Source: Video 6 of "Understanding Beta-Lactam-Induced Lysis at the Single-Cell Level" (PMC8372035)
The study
The authors film single Escherichia coli cells exposed to cephalexin, a beta-lactam that blocks penicillin-binding proteins, including the division-specific PBP3. They ask whether turgor pressure, mechanosensitive channels and cell shape influence how cells respond.

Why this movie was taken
It belongs to the cell-shape experiments. The strain is mreB-titratable: native mreB (an actin homologue needed for cell wall synthesis and rod shape) is removed, and mreB is expressed from an aTc-inducible construct. Lower aTc, above a threshold of 1 ng/mL, gives wider cells at an unchanged growth rate. Here aTc is 3 ng/mL and cephalexin is 50 µg/mL. A population is filmed in one phase-contrast panel at 37°C, without fluorescent markers; the methods indicate cells under an LB-agarose pad containing the drug. Frames are 1 min apart for about 2 h, clock in hours:minutes:seconds. Field about 128 by 130 µm; scale bar 20 µm.

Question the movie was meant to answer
How do cells with altered MreB expression and width behave over time in cephalexin?

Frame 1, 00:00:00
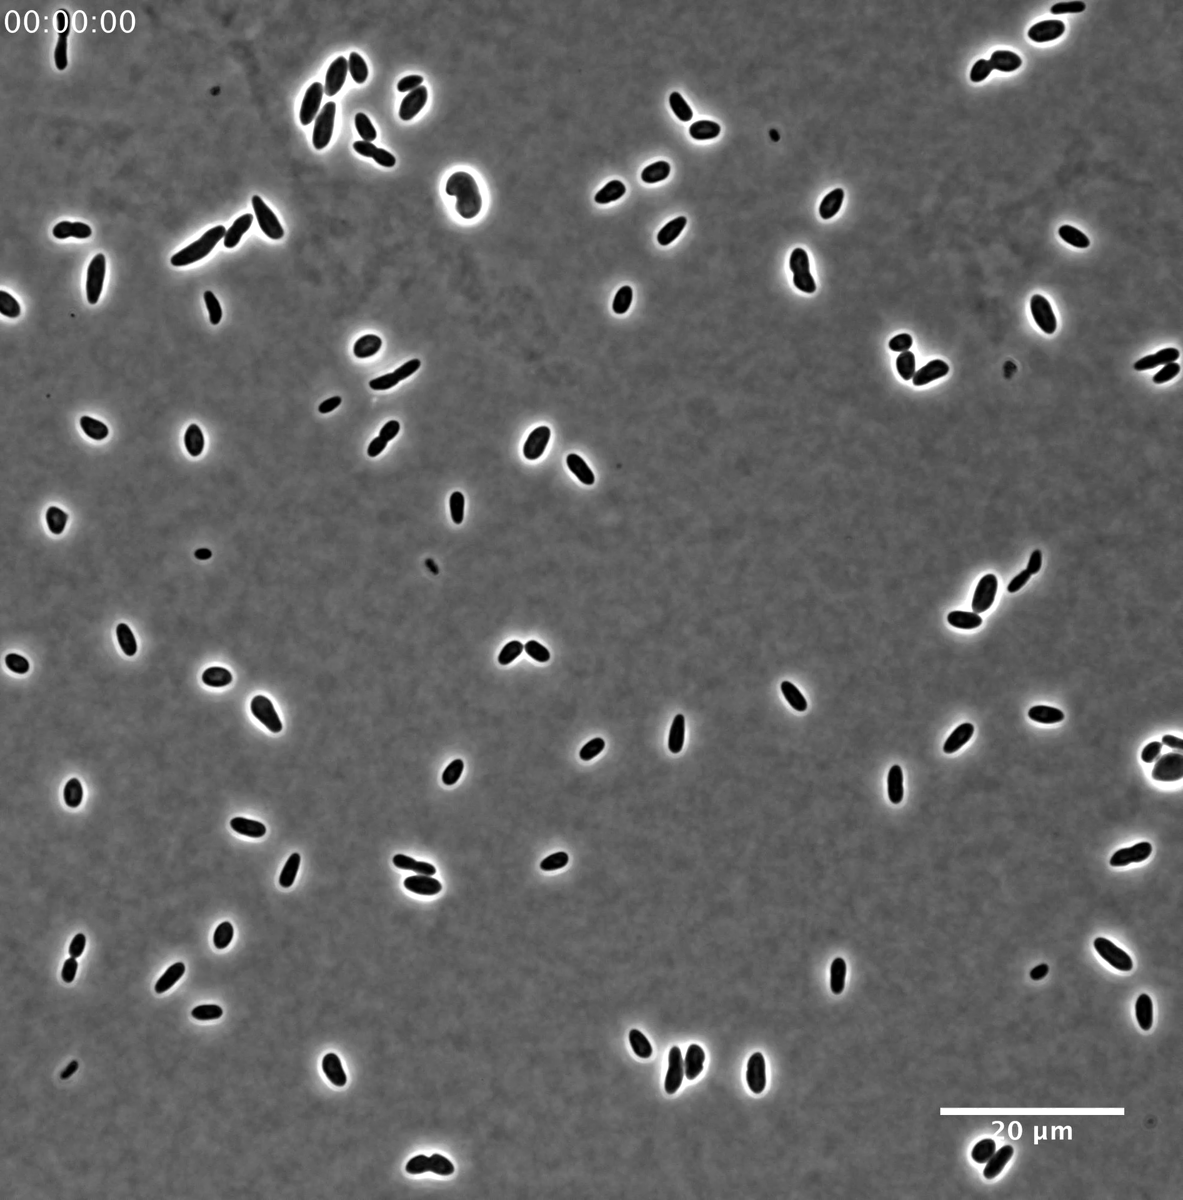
Each E. coli cell here is held in shape by a peptidoglycan wall under turgor. MreB filaments guide wall synthesis along the sides, keeping growth rod-like, while FtsZ and the division synthase PBP3 build the septum that separates daughters. In this strain, low aTc limits MreB, so side-wall insertion is less well confined and cells become wide. Cephalexin should block PBP3 while side-wall growth continues. In other E. coli, this yields filaments that eventually bulge at a would-be division site and lyse. The movie asks how that sequence plays out when the cell starts out wide.

At the clock's zero, the population is mostly intact and has not filamented. Most cells are stubby ovals or short rods, about 3–5 µm long, and dense in phase contrast, which indicates that they retain their cytoplasm. Widths vary from cell to cell, probably reflecting uneven MreB levels. Several cells are pinched at the middle, so they had begun dividing, perhaps before the drug took hold; whether they can finish is an open question. One large, kidney-shaped cell is paler and much wider than its neighbours, suggesting that its shape control had already failed, although it still has a distinct boundary. A few tiny, faint bodies may be minicells or remnants of dead cells.

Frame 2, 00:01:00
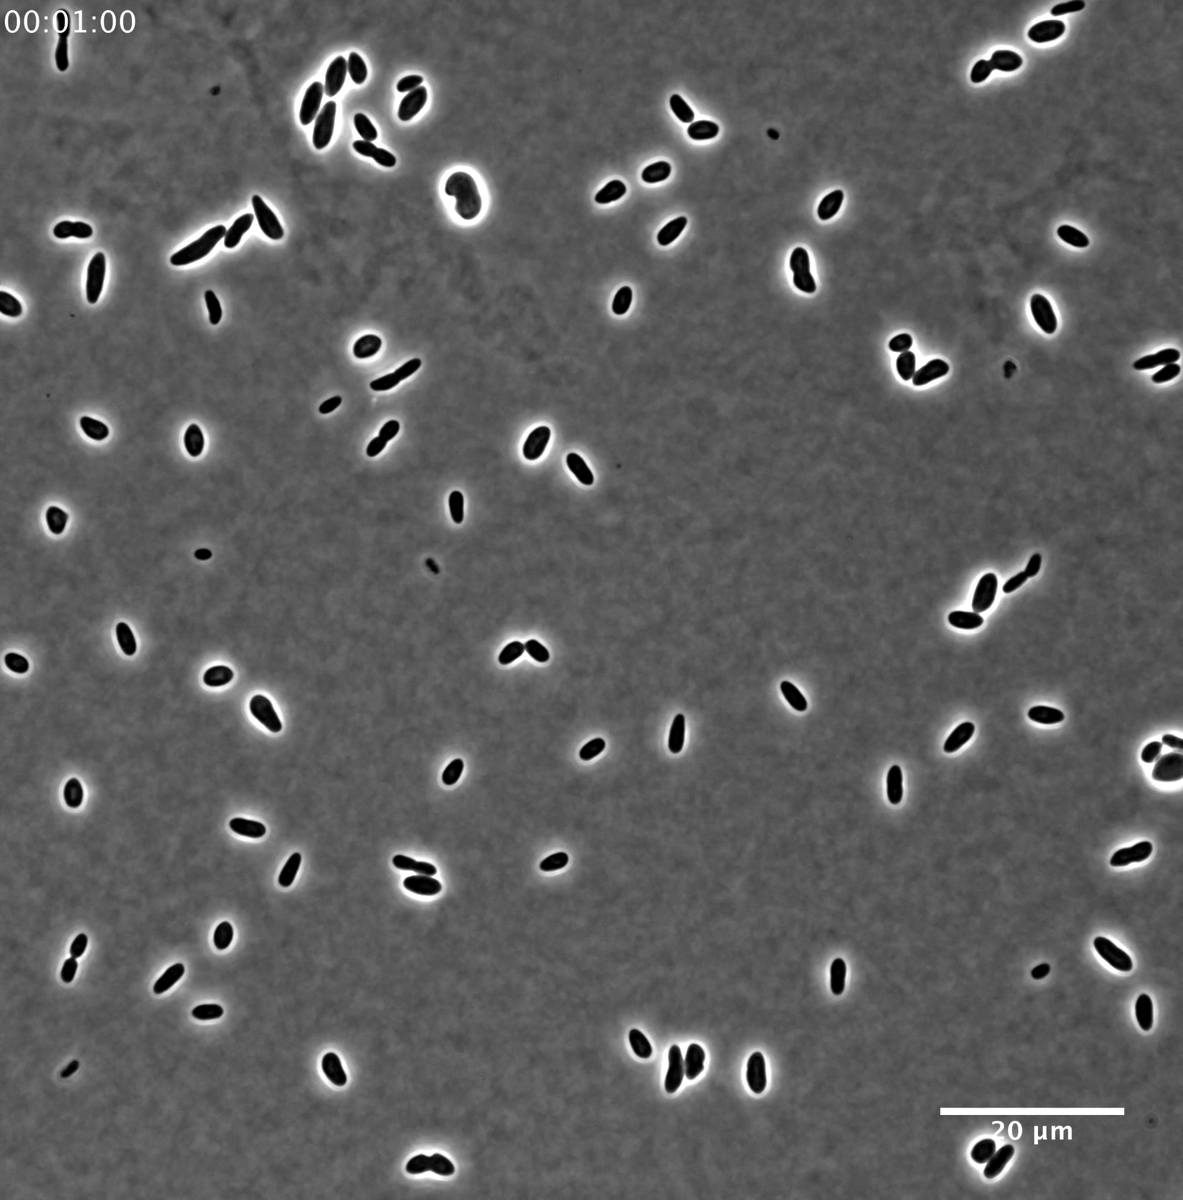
The population did not visibly change in this minute: no cell divides, bulges or lyses, and all keep the dense interior of an intact cytoplasm. That is expected even if the drug is already acting. If these cells double in roughly 20–30 minutes, as E. coli often does in rich medium at 37°C, one minute adds only about 2–3% to a short cell, around 0.1 µm, which is too little to distinguish from the cells' small shifts under the pad. So the frames cannot yet tell whether growth continues.

The pinched cells hold their constrictions without separating, but a septum normally takes many minutes to close, so this is not yet evidence that PBP3 is blocked. The large kidney-shaped cell also keeps its outline and its pale but undiminished contents, so its wall is withstanding turgor for now despite its abnormal shape.

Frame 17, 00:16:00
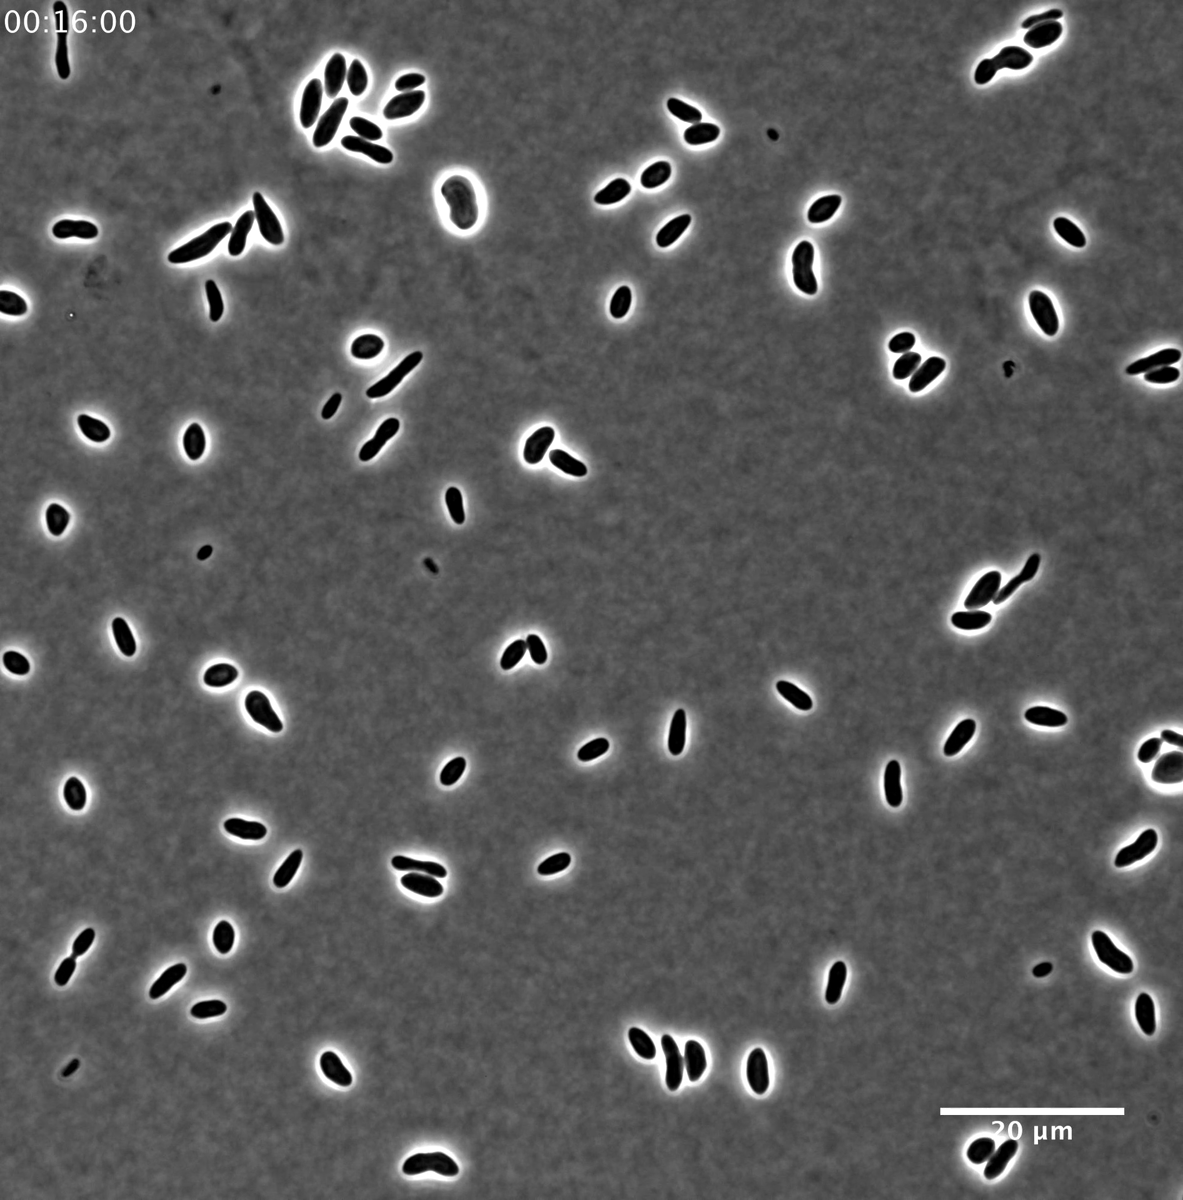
The cells are growing but not dividing, as expected if cephalexin blocks septum synthesis while wall insertion elsewhere continues. Nearly all of them grow at a similar pace: the typical cell covers about a quarter more area after 15 minutes, with rods adding mostly length (about 17%) and ovals adding length and girth about equally. Allowing for the extra width, volume probably doubles in 35–40 minutes, so width changes where the new wall goes, not how fast the cell grows. No pinched cell visibly separates. In several, the waist becomes shallower, probably because new wall is added around a stalled septum and turgor rounds it out; a few others keep a narrow neck. This now supports a division block, which the first minute could not show.

One cell, about 5–6 µm long and without an obvious pinch, fails early and in stages. Its halo weakens and it shrinks slightly by 00:02:00, so it probably leaked first; by 00:06:00 a small bleb sits on its flank, and by 00:07:00 only a faint ghost remains. The membrane probably pushed through a local wall defect, resealed or leaked slowly for a few minutes, then ruptured. Its neighbours stay dense, so this weakness is not yet shared. The pale, kidney-shaped giant enlarges yet holds together, so extreme width alone does not cause immediate lysis.

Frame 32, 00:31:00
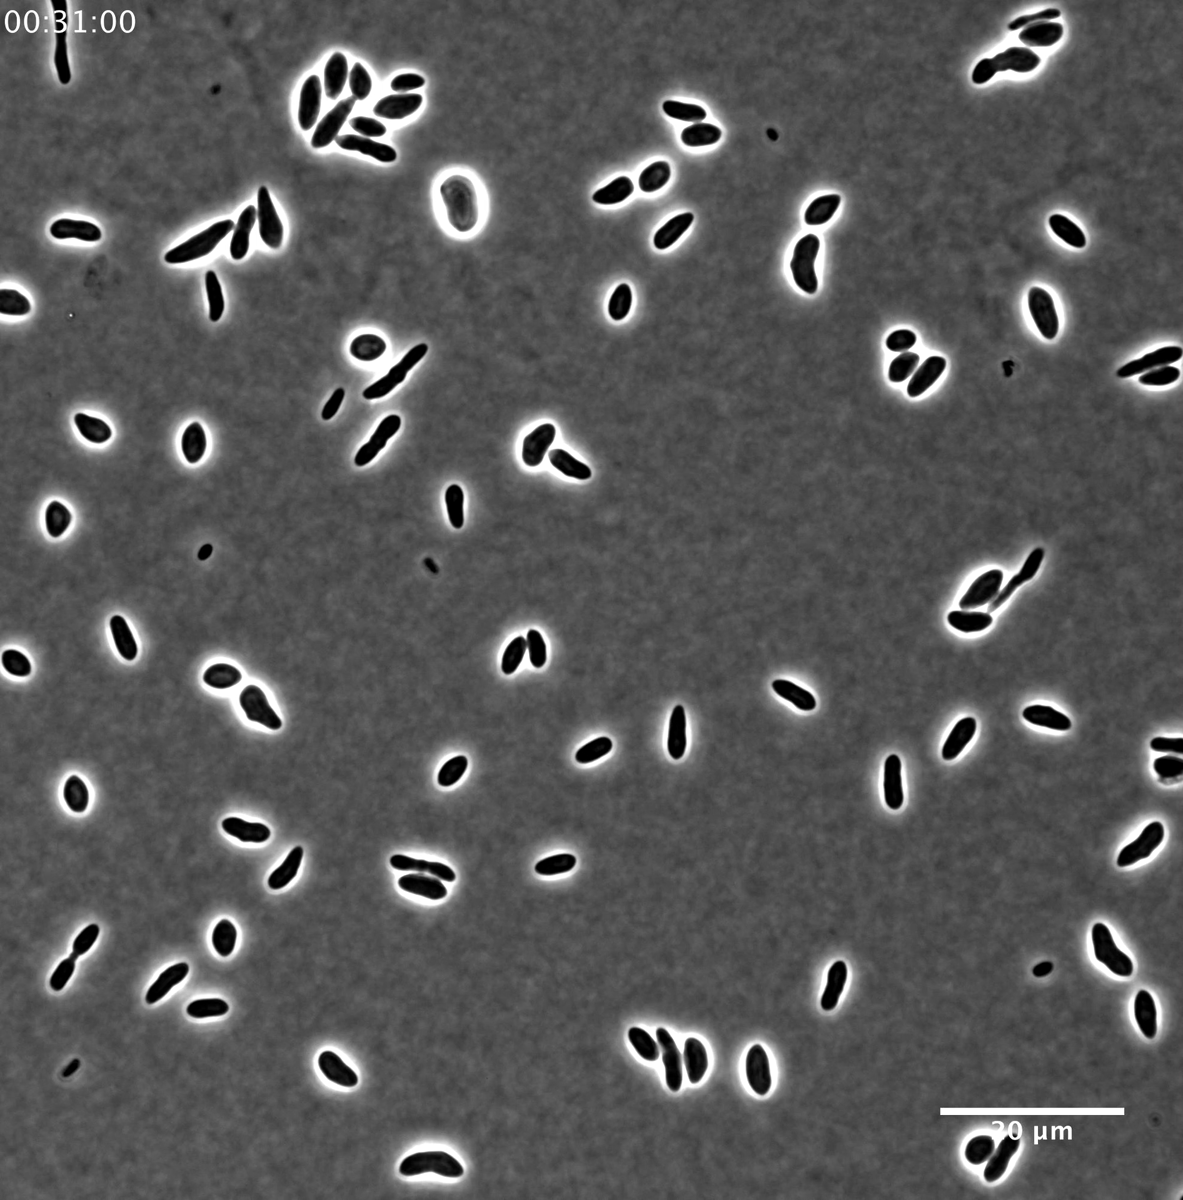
The division block holds while growth continues almost evenly across the population. Rods and ovals alike gain about a fifth more area in these 15 minutes; rods put it mainly into length (10–20%), while ovals add as much girth as length and so look as if they barely elongate. That is what limited MreB should do: wall is still inserted, but less of it is confined to lengthening the cell. No constricted cell visibly separates: one narrow-necked pair keeps its waist as both halves elongate, as expected if the septum has stalled and wall synthesis continues outside it. Some wide cells now look paler at the centre, but in phase contrast a thicker cell can do this without losing cytoplasm.

A second cell is probably lost. Between 00:26:00 and 00:27:00 a large, pale cell at the field edge disappears, leaving granular material, and its two dense neighbours shift abruptly into the space. Lysis is the likeliest reading, though its rupture site is not visible. Wall tension rises with radius at a given turgor, so its width may have contributed. Yet the kidney-shaped giant survives, and its concave flank fills out toward an oval, suggesting that its wall is still yielding or being remodelled. Width may add risk, but it does not set the moment of failure.

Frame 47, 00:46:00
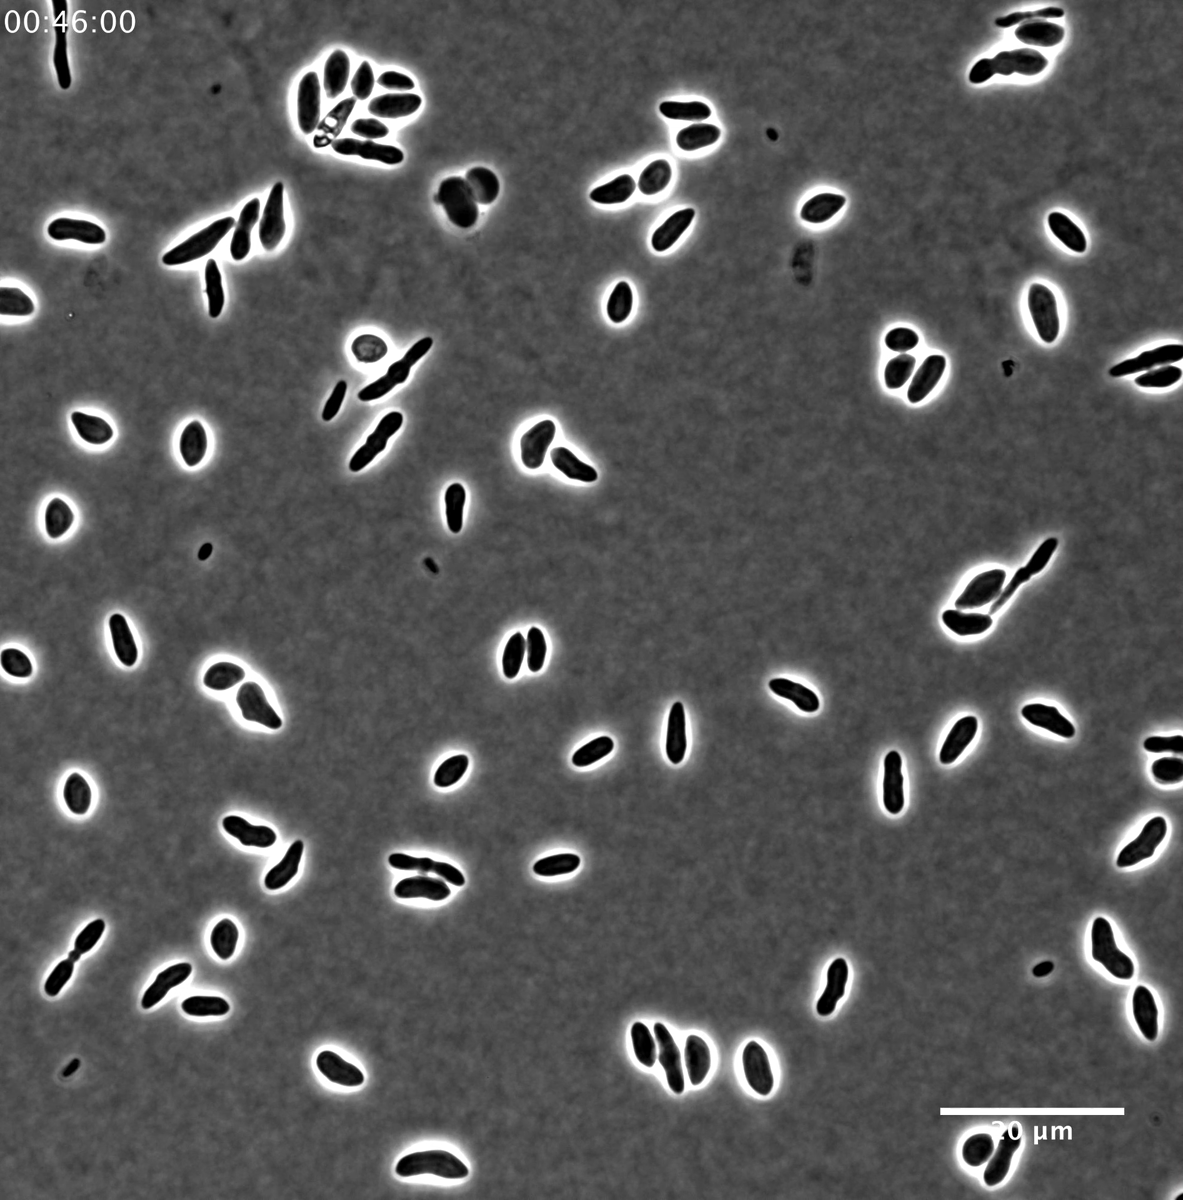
Failure now takes different forms. A curved cell lyses outright between 00:32:00 and 00:33:00, leaving a shrunken, granular ghost while its touching neighbour stays intact. The giant fails in steps: by 00:41:00 it darkens and its halo weakens, by 00:44:00 rounded blebs have emerged, and by 00:46:00 one is nearly 4 µm across. Darkening here probably means lost dry mass or thickness, since very thick, dense cells can look pale in phase contrast. The giant likely leaked first, through small defects or perhaps mechanosensitive channels. Its membrane then bulged through widening wall gaps, and residual turgor inflated the blebs without bursting them.

A spindle-shaped cell in the dense cluster turns pale with bright inclusions by 00:39:00, keeping its outline, so its wall seems to outlast the cytoplasm's organisation. A nearby oval also pales, but may just be thickening.

The rest keep growing without separating, covering about another fifth more area in 15 minutes. Bulges now mark stalled division sites: a long rod beside the paling oval swells clearly at mid-cell by 00:39:00, and the narrow-necked pair gains a small swelling at its waist. Probably the wall there was already committed to a septum that PBP3 cannot finish, so it yields to turgor.

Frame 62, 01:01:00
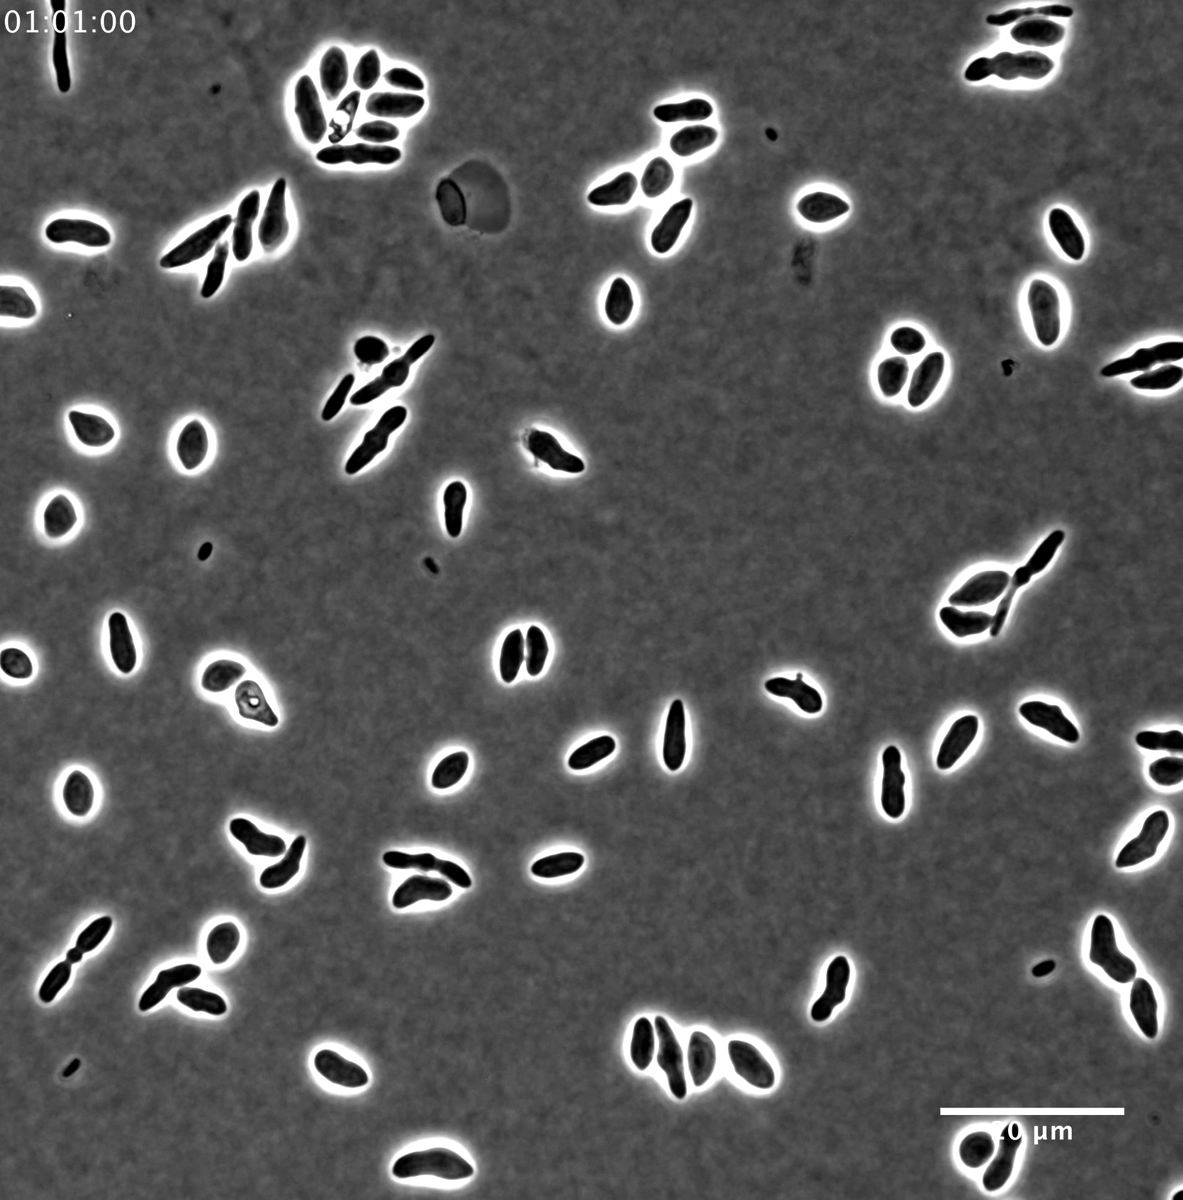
Blebbing now links several of the failures, as membrane escapes through gaps in the wall under turgor. The kidney-shaped giant lets go first: by 00:48:00 its bleb has become a thin, pale sphere, eventually about 6 by 8 µm, beside a collapsed body. The sphere barely changes afterwards, so it has probably lost most of its cytoplasm and turgor. A wide cell touching a rod blebs by 00:50:00 and is debris by 00:53:00, while the rod survives. A pale, rounded cell puts out small blebs by 00:49:00 but holds for about eight minutes, then darkens abruptly by 00:58:00. That supports paleness meaning a thick, dense cell here, and darkening meaning lost contents.

Another wide cell turns pale with bright inclusions inside an intact outline, like the spindle-shaped cell, perhaps as its cytoplasm condenses.

Survivors are still growing without separating: the typical cell has doubled its area since the start, being about half again as long and a third wider, though the pace is easing. Some constricted cells develop clearer mid-cell swellings, and one sprouts a small bleb near its waist, consistent with weakness at stalled division sites.

